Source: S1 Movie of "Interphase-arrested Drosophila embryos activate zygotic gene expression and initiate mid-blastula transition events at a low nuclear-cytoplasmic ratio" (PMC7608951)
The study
The early Drosophila embryo is a syncytium whose nuclei go through rapid division cycles before the mid-blastula transition. The authors ask whether the embryo's own (zygotic) transcription depends on reaching a certain ratio of nuclei to cytoplasm, or on the cell cycle. They compare control embryos with embryos whose cell cycle is arrested by RNAi against the three mitotic cyclins.

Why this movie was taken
It is the control, without cell cycle arrest, for a live reporter of the gene knirps (kni BAC>MS2). MS2 sequences in the nascent RNA bind MCP-GFP supplied by the mother, so a green dot inside a nucleus marks ongoing transcription of the reporter; diffuse green is unbound MCP-GFP. Nuclei are red (mCherry-PCNA according to the matching figure legend; the stock list instead names Histone-RFP). Single panel, one embryo. The printed clock is in minutes, 000' to 110', about 2 min per frame; its exact zero point is not stated for the movie. Scale, orientation and embryo side are not given.

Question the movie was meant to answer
When, and in which nuclei, are reporter dots visible in a control embryo?

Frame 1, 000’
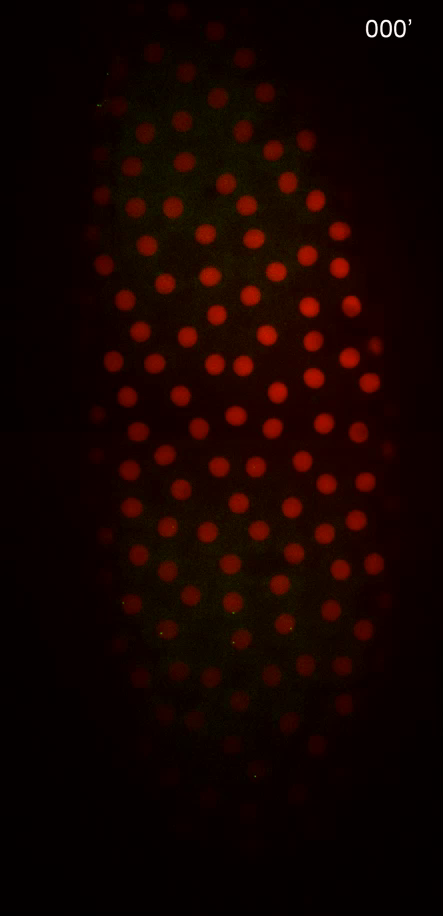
The embryo is a syncytium: its nuclei share one cytoplasm and divide rapidly, nearly in step, without cell membranes between them. Maternal products run these early cycles. In wild-type embryos the cycles lengthen through cycle 13, and cellularization and large-scale zygotic transcription follow in cycle 14. Each mitosis aborts unfinished transcripts, so short interphases limit how much RNA a gene can make. Doubling nuclei also raises the nuclear-to-cytoplasmic ratio, so in this control the two candidate timers, ratio and cell cycle, advance together; cyclin knockdown is meant to separate them. The knirps reporter shows transcription directly, because maternal MCP-GFP gathers on nascent MS2 RNA at the gene. knirps is a gap gene, normally confined to particular anterior-posterior regions by maternal and gap factors.

The nuclei have already reached the cortex and are in interphase, as their round, smooth, evenly filled outlines show. Their wide spacing suggests an early blastoderm cycle, probably 10 or 11. A few nuclei already seem to be transcribing the reporter: faint dots lie in or beside several nuclei toward one end, while most nuclei in the middle have none. That end may be posterior, where knirps is known to be expressed, but with so few, tiny dots a spatial pattern is not yet secure.

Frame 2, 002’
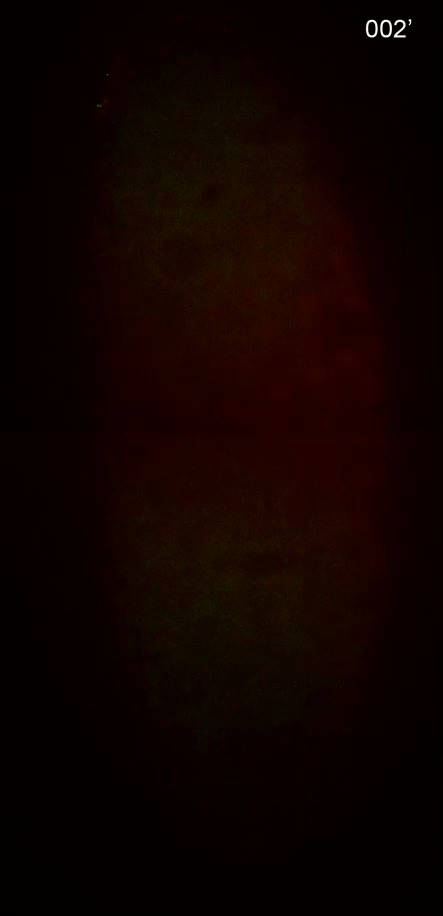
The embryo has entered mitosis almost everywhere at once. All the nuclei lose their marker within about 2 minutes, leaving a weak haze through the shared cytoplasm. This fits mCherry-PCNA, a soluble replication protein that is held in interphase nuclei and escapes when the nuclear envelope becomes permeable. Histone-RFP would have stayed on condensed chromosomes as bright plates, so the frame favours the PCNA label. A focus shift could also hide nuclei, but loss across the whole visible surface makes mitosis likelier. The near-synchrony is probably set by Cdk1 activation, which is known to sweep through the syncytium as fast waves.

The reporter dots in those nuclei are gone too, as expected if chromosome condensation stops transcription and nascent MS2 RNA is released. Two specks at the embryo's edge, near the opposite end, persist in place through this change, so they are probably not transcription sites.

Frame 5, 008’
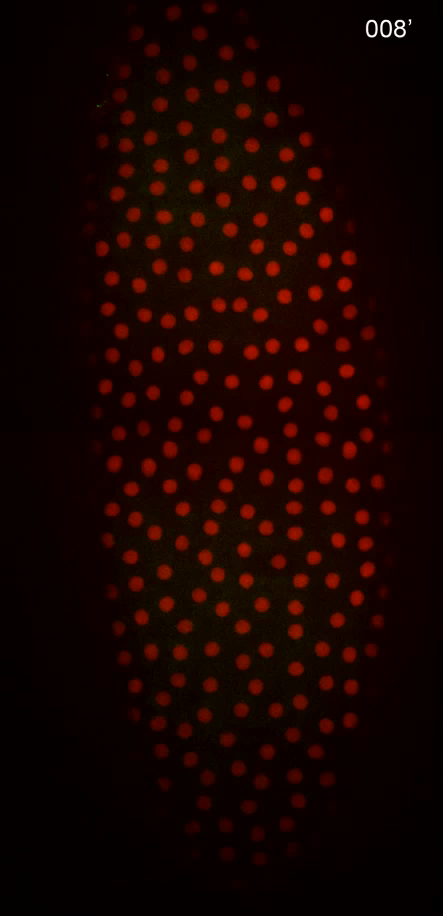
The embryo has left mitosis and begun a new interphase. Daughter nuclei are rebuilding their envelopes and importing marker from the shared cytoplasm: none is visible at 004’, small dim nuclei appear across the surface at 006’, and by 008’ they are larger, rounder and about twice as bright while the haze between them fades. This refilling and swelling strengthens the case for mitosis over a focus shift, and for PCNA over histone. In other work, replication begins immediately after each of these early mitoses [PMC12754778], so the nuclei are probably already copying their DNA.

The nuclei return almost together, as expected when mitotic exit is coordinated through common cytoplasm. Their number on the visible surface has doubled since 000’, from about 115 to 225, so the nuclear-to-cytoplasmic ratio has doubled too. This is probably cycle 12, although 11 is still possible from spacing alone.

No nucleus shows a convincing reporter dot yet; the edge specks remain unchanged. Mitosis has reset transcription, and polymerases probably need more time to reload the gene and make enough MS2 RNA, although weak activity could escape detection.

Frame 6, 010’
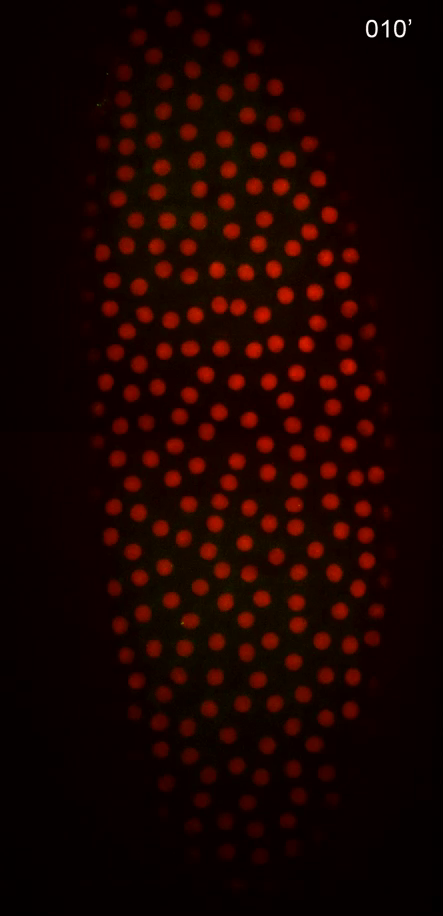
A few nuclei are probably restarting knirps reporter transcription, about 4 minutes after nuclei began to re-form. One distinct new MCP-GFP dot sits at the rim of a nucleus in the half where dots were seen before mitosis. A second, fainter one lies inside a nucleus nearer mid-embryo, and a third is marginal. Nearly all other nuclei remain silent or below detection. Such scattered onset suggests that each gene copy fires by chance, with activators and polymerase having only just begun to engage the reopened chromatin. A dot also needs several polymerases to have transcribed the MS2 repeats, so it lags initiation. With so few dots, a knirps domain still cannot be drawn, and the rim dot could be a particle unless it persists.

The nuclei meanwhile swell a little more and stay round and evenly filled, so import continues but more slowly than at 006’ to 008’. No nucleus shows signs of entering mitosis.

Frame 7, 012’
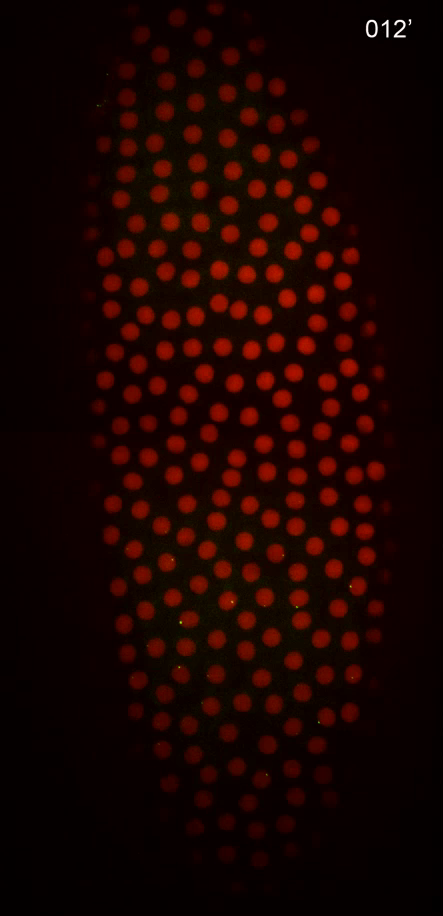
The embryo is now switching on the knirps reporter in many more nuclei, and only in one half. Roughly a dozen nuclei, scattered from just past mid-embryo toward the end where the first dots appeared, carry an MCP-GFP dot, against two or three at 010’. The rim dot has stayed with its nucleus and brightened, so it is very likely a transcription site rather than a particle, and the marginal third dot has strengthened too. The fainter dot nearer mid-embryo has almost faded, perhaps a brief burst or a move out of focus.

Nuclei in the other half have re-formed just as fully but show no dots, so being in interphase is not enough. Regional activators and repressors probably bias which nuclei fire, consistent with the known posterior knirps domain, while active and silent neighbours still intermingle within it. Active nuclei mostly show a single dot, probably one reporter copy.

The nuclei swell slightly and dim, perhaps as PCNA is diluted; none is entering mitosis.

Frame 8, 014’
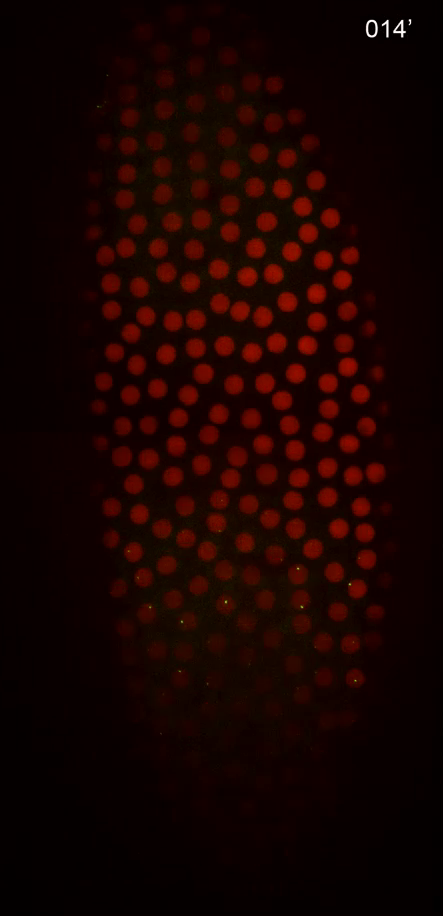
The embryo is entering its next mitosis as a wave, starting at its ends. Nuclei at the reporter-expressing end have almost lost their PCNA and those farther in are partly emptied, while mid-embryo nuclei stay full; the opposite end is also dimming, but less. This graded loss fits Cdk1 activity spreading through the shared cytoplasm. Sharp MCP-GFP dots in several dimmed nuclei argue against a simple focus shift. The dimming I put down to dilution at 012’ may have been the start of this wave.

Transcription is being cut off from the same end. Dots near the pole have vanished or weakened, while several farther in persist or brighten, some in nuclei already losing PCNA. Polymerases already on the gene probably keep holding nascent RNA until chromosomes condense further. With only about 8 minutes since nuclei reappeared, and dots detectable for roughly 4, each gene copy probably had time for little RNA. The half toward the opposite end stayed silent throughout.

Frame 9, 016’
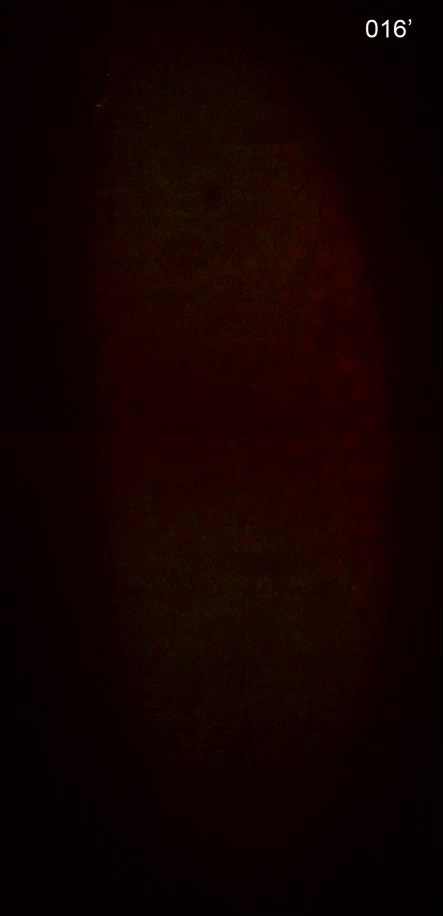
The mitotic wave has crossed the whole visible embryo, and essentially every nucleus has released its PCNA. Nuclei in mid-embryo, full at 014’, have now emptied into a weak haze. Only faint round remnants survive along one flank near mid-embryo, where nuclei were among the brightest before. These are probably the last to become permeable rather than the first to re-form, since they lie where the wave arrived late. This supports Cdk1 activity spreading from the ends inward within about 2 to 4 minutes.

The reporter dots that outlasted early PCNA loss have gone as well. Chromosome condensation has probably stopped transcription and freed the nascent MS2 RNA, leaving MCP-GFP diffuse. The edge specks remain, again unlike transcription sites.

This mitosis comes about 14 minutes after the last, so regional knirps activity was confined to a brief late part of that interphase and must restart in the daughter nuclei.

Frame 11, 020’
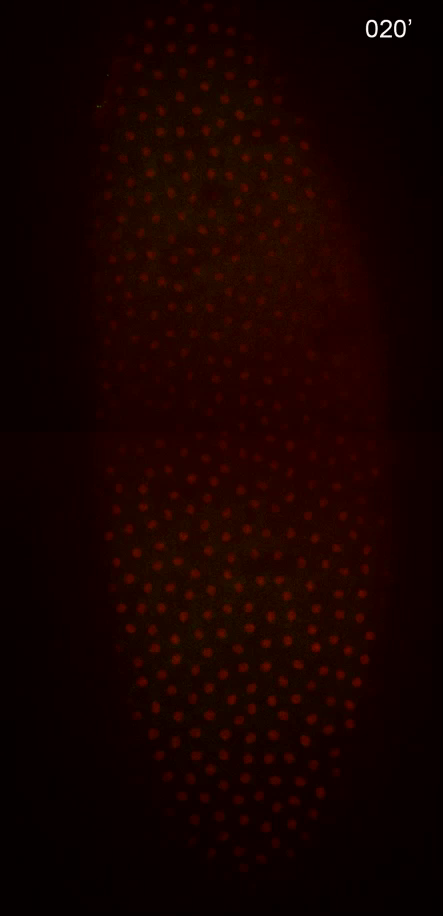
The embryo has left mitosis, and its daughter nuclei are rebuilding their envelopes and re-importing PCNA. None is visible at 018'; by 020' small, compact nuclei cover the whole surface. They are brightest in the reporter half, fairly bright toward the opposite end and faintest in mid-embryo, where more PCNA still lies free in the cytoplasm. Mitotic exit thus repeats the order of entry, ends first and middle last. The likely cause is that each region inactivates Cdk1 a roughly fixed time after activating it, so the wave's delay carries into the next cycle. The flank remnants were gone by 018', which supports reading them as the last nuclei to empty.

This division has nearly doubled the nuclei again, from about 225 to 410 on the visible surface, making this probably cycle 13, so the nuclear-to-cytoplasmic ratio rises as another cycle begins.

No nucleus shows a convincing MCP-GFP dot, even in the half active before mitosis. As at 008’, re-forming a nucleus precedes detectable knirps reporter transcription.

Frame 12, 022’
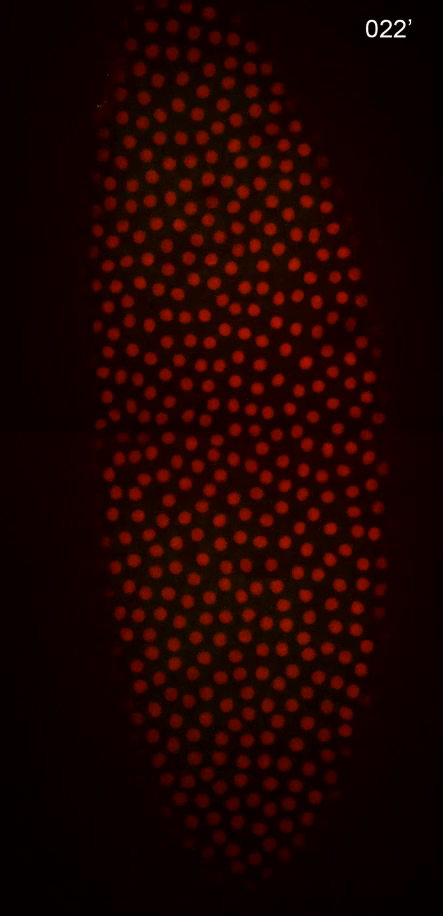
The embryo's new nuclei are now importing PCNA quickly, and those in mid-embryo have caught up. The faint, compact nuclei there at 020’ are now round, roughly one and a half times wider and among the brightest, while the haze between them has nearly cleared. The free PCNA in the cytoplasm has therefore mostly moved into nuclei through rebuilt envelopes and working pores, probably to serve DNA replication that has already begun. The delay left by the mitotic wave is largely masked within 2 minutes, because late nuclei are filling during the same steep import phase. Nuclei near the reporter-end pole now look dimmer than those in mid-embryo, possibly because they lie deeper where the surface curves away.

No nucleus shows a convincing MCP-GFP dot, including those in the half active last cycle. Nuclear import is again running ahead of detectable knirps reporter transcription; polymerases probably still need to engage the gene and copy the MS2 repeats.

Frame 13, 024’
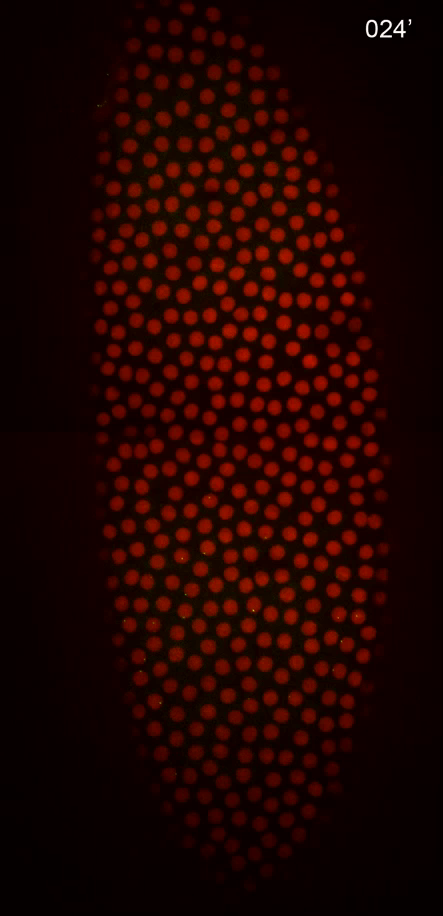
The embryo is restarting knirps reporter transcription in this cycle, again only in the half that was active before mitosis. About fifteen nuclei there now carry an MCP-GFP dot, against none at 022’. Most dots are faint and single, some at the nuclear rim, with silent neighbours in between. Active nuclei lie from just past mid-embryo toward that end, but not in the nuclei nearest the pole, so expression may form a band, although the dim polar nuclei could hide weak dots.

As in the last cycle, dots appear about 4 minutes after nuclei re-form, but then only two or three were visible at that point. Even allowing for doubled nuclei, more gene copies have started early. Accumulating activators or more accessible chromatin could explain this; the movie cannot separate nuclear-to-cytoplasmic ratio from cycle number.

Nuclei everywhere have widened by about 15% without dimming, so PCNA import continues. The silent half swells as much as the active half, again showing that nuclear growth alone does not switch on knirps.

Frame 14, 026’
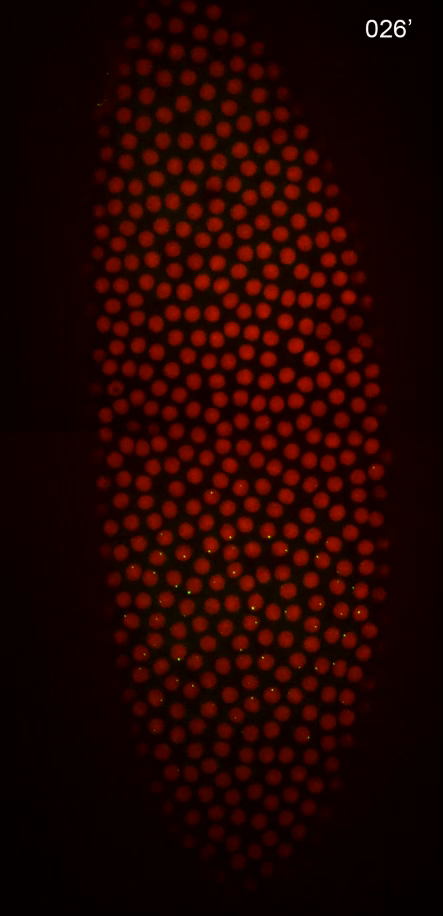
The embryo is recruiting many more nuclei into knirps reporter transcription, and gene copies already active are loading more polymerases. Roughly forty to fifty nuclei now carry an MCP-GFP dot, about three times as many as at 024’ and well above last cycle's dozen. Several earlier dots stay with their nuclei and brighten, as expected if polymerases follow one another along the gene and more nascent MS2 RNA accumulates at once.

The new dots mostly fill gaps within the same region instead of extending it toward the silent half. The nuclei nearest the reporter-end pole still show none, which strengthens the case for a band. That fits the known posterior knirps domain, probably set by activators and by repressors on either side, although dim polar nuclei could still hide weak dots. Silent nuclei remain among active ones, so onset is still staggered.

Nuclei everywhere swell slightly and keep their PCNA, so mitosis has not yet begun to interrupt transcription.

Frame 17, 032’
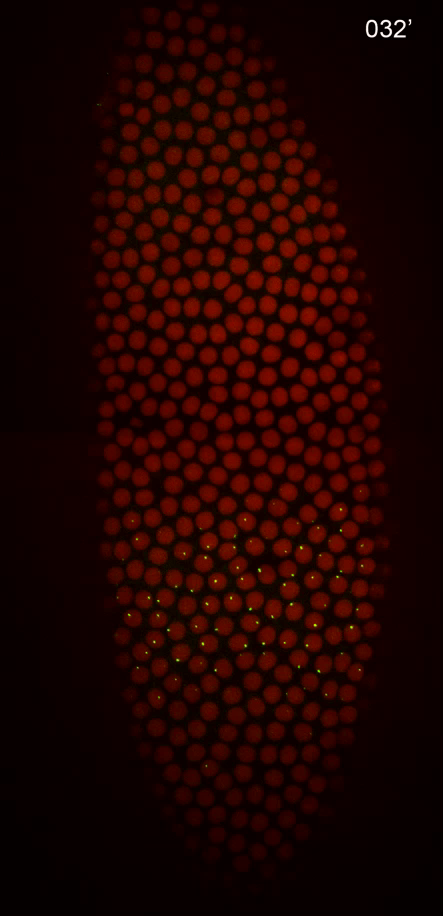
The embryo is now transcribing the knirps reporter strongly in a clear band. Roughly seventy to eighty nuclei carry an MCP-GFP dot, and many dots are brighter than at 026', so gene copies are probably loaded with more polymerases. Recruitment slows as the band fills, and its mid-embryo edge barely advances. Nuclei nearer the reporter-end pole stay almost all silent; one isolated dot there shows that dim nuclei can reveal activity, which makes a real boundary likelier.

Nuclei are probably finishing DNA replication. Brighter patches appear within some of them at 028' and 030', as expected if PCNA gathers on late-replicating DNA. By 032' nuclei are smooth, about 14% wider and about a fifth dimmer than at 026', to the same degree in every region. Because widening and dimming go together and are uniform, dilution of a fixed amount of PCNA in swelling nuclei explains it better than a mitotic wave, and the outlines are intact.

About 12 minutes after nuclei re-formed, dots persist; last cycle, PCNA loss was already under way by 8. The longer interphase has given knirps roughly twice the detectable transcription time.

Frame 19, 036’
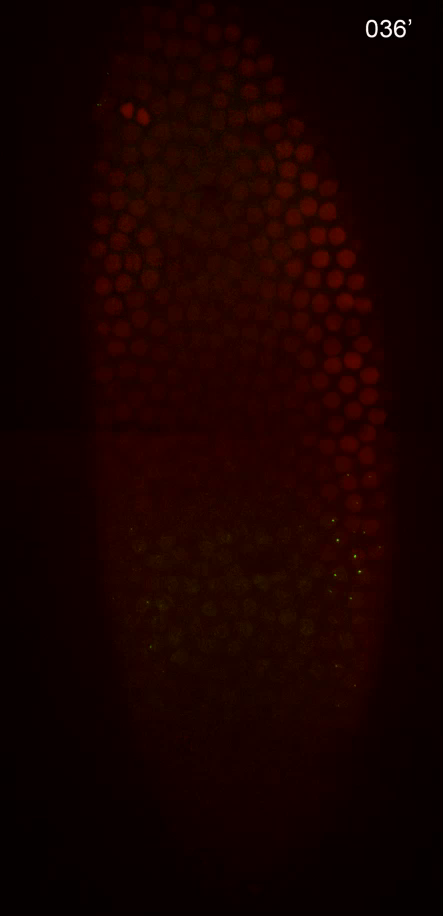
The embryo is entering its next mitosis, and the wave is shutting down the knirps reporter as it passes. At 034' nuclei in the middle of the band and toward the reporter-end pole are losing PCNA, though most dots remain. By 036' that end and central mid-embryo have emptied, the opposite half keeps faint outlines and one flank remains full. Cdk1 activity this time appears to start in the reporter half and reach the flanks late. Nuclei of the silent half had not dimmed further at 034', so their earlier dimming was not the start of this wave.

Dots survive mainly in that flank, with a few weak ones on the other, so transcription ends locally as each nucleus enters mitosis. The soft, nucleus-spaced MCP-GFP left in the band could include released MS2 RNA, but haze of similar mean level in the silent half suggests much of it is unbound protein.

Nuclei stayed intact for about 14 minutes, against about 8 last cycle, consistent with known lengthening. Near the opposite end, two adjacent nuclei stay compact and bright, probably out of step with their neighbours.

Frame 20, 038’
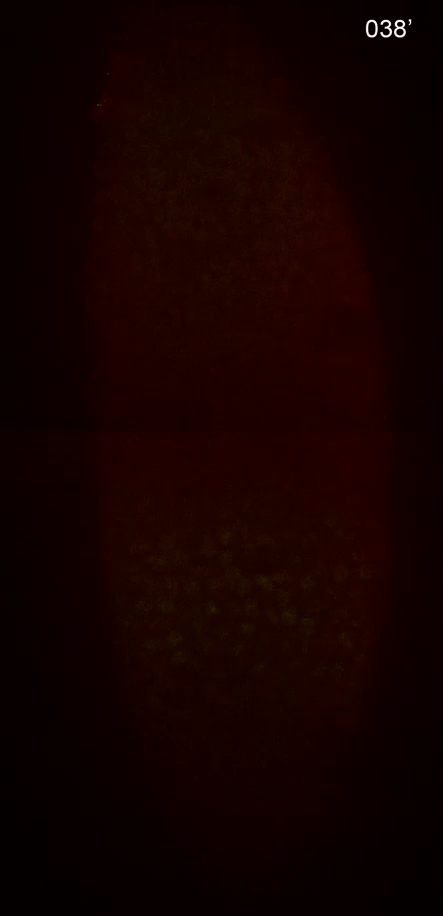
The whole visible embryo is now in mitosis. The last nuclei to hold PCNA, along the late flank and in the half opposite the reporter band, have emptied into the shared cytoplasm within 2 minutes, so the wave has taken about 4 minutes to cross. The two compact, out-of-step nuclei have emptied as well or left the surface; these frames cannot distinguish the two.

Knirps transcription has stopped, or nearly so: the sharp dots that survived on the late flank are gone. What remains in the band is MCP-GFP in soft patches at roughly nuclear spacing, about as bright as at 036', while the haze in the silent half has fallen by about a fifth, so the patches now stand out. Because they match the region that was transcribing, they probably include MS2 RNA released or accumulated around each dividing nucleus. That weakens my 036' view that much of the signal was unbound protein, though uneven MCP-GFP or focal depth could contribute. A few brighter points within the patches could be lingering nascent RNA or RNA clusters.

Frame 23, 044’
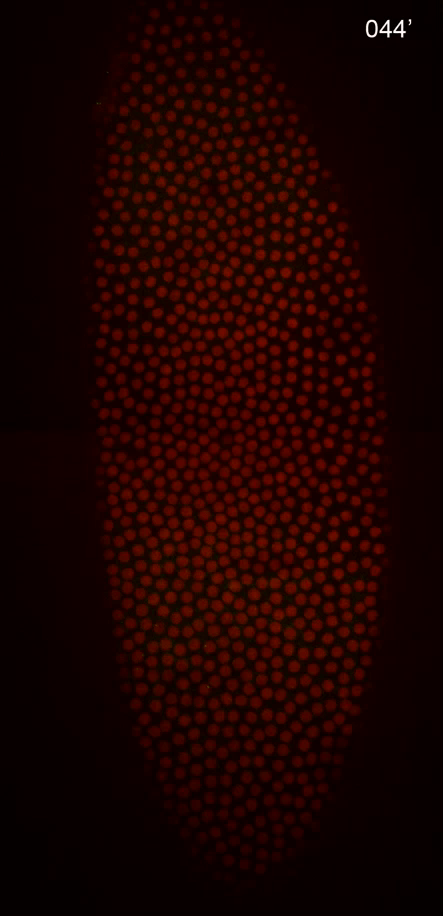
The embryo has completed another division, and its daughter nuclei have resealed enough to import PCNA. None is visible at 040'; small nuclei appear at 042', strongest in the reporter half and faintest toward the opposite end and along one flank. By 044' nuclei everywhere are round, wider and bright, and the cytoplasmic haze has largely cleared. Exit therefore broadly follows the order of entry, supporting local, delayed Cdk1 inactivation. The nuclei are now visibly more crowded, with about 790 on the visible surface against about 410, as expected after doubling, so this is probably cycle 14, with a higher nuclear-to-cytoplasmic ratio.

The soft MCP-GFP patches in the band last through 040', then thin to a weak haze between nuclei. Released reporter RNA may be dispersing or decaying, while some unbound MCP-GFP redistributes. Two tiny dots inside the former band may be the first renewed knirps transcription, but they need to persist. Nearly all nuclei remain silent, so nuclear rebuilding again precedes widespread detectable activity.

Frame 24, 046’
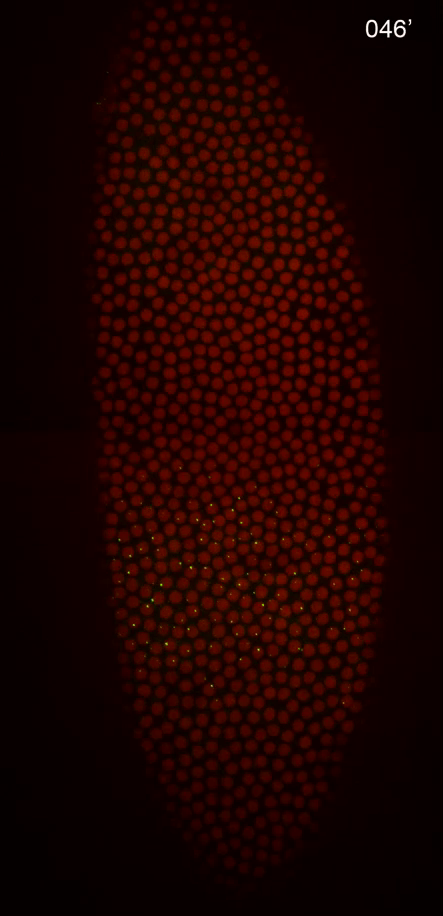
The embryo is restarting knirps reporter transcription almost in a burst, again within the former band. Roughly seventy to ninety nuclei carry an MCP-GFP dot, against two tentative ones at 044'; both of those persist in place and brighten, so they were very probably real. Most dots are small and single, with silent neighbours between them, as expected while gene copies are still loading polymerases.

For the third cycle running, clear dots appear about 4 minutes after nuclei re-form, but the number at that point has climbed from two or three to about fifteen to at least seventy. Doubling nuclei explains only part of this. A steady lag is expected: in other work transcription starts about 3 minutes after replication begins [PMC12754778], and copying the MS2 repeats adds more. The rising response could come from accumulated activators, more accessible chromatin or memory of earlier activity.

Nuclei everywhere widen by only about a tenth or less, yet those in the opposite half and near the reporter-end pole stay silent, so regional control still holds.

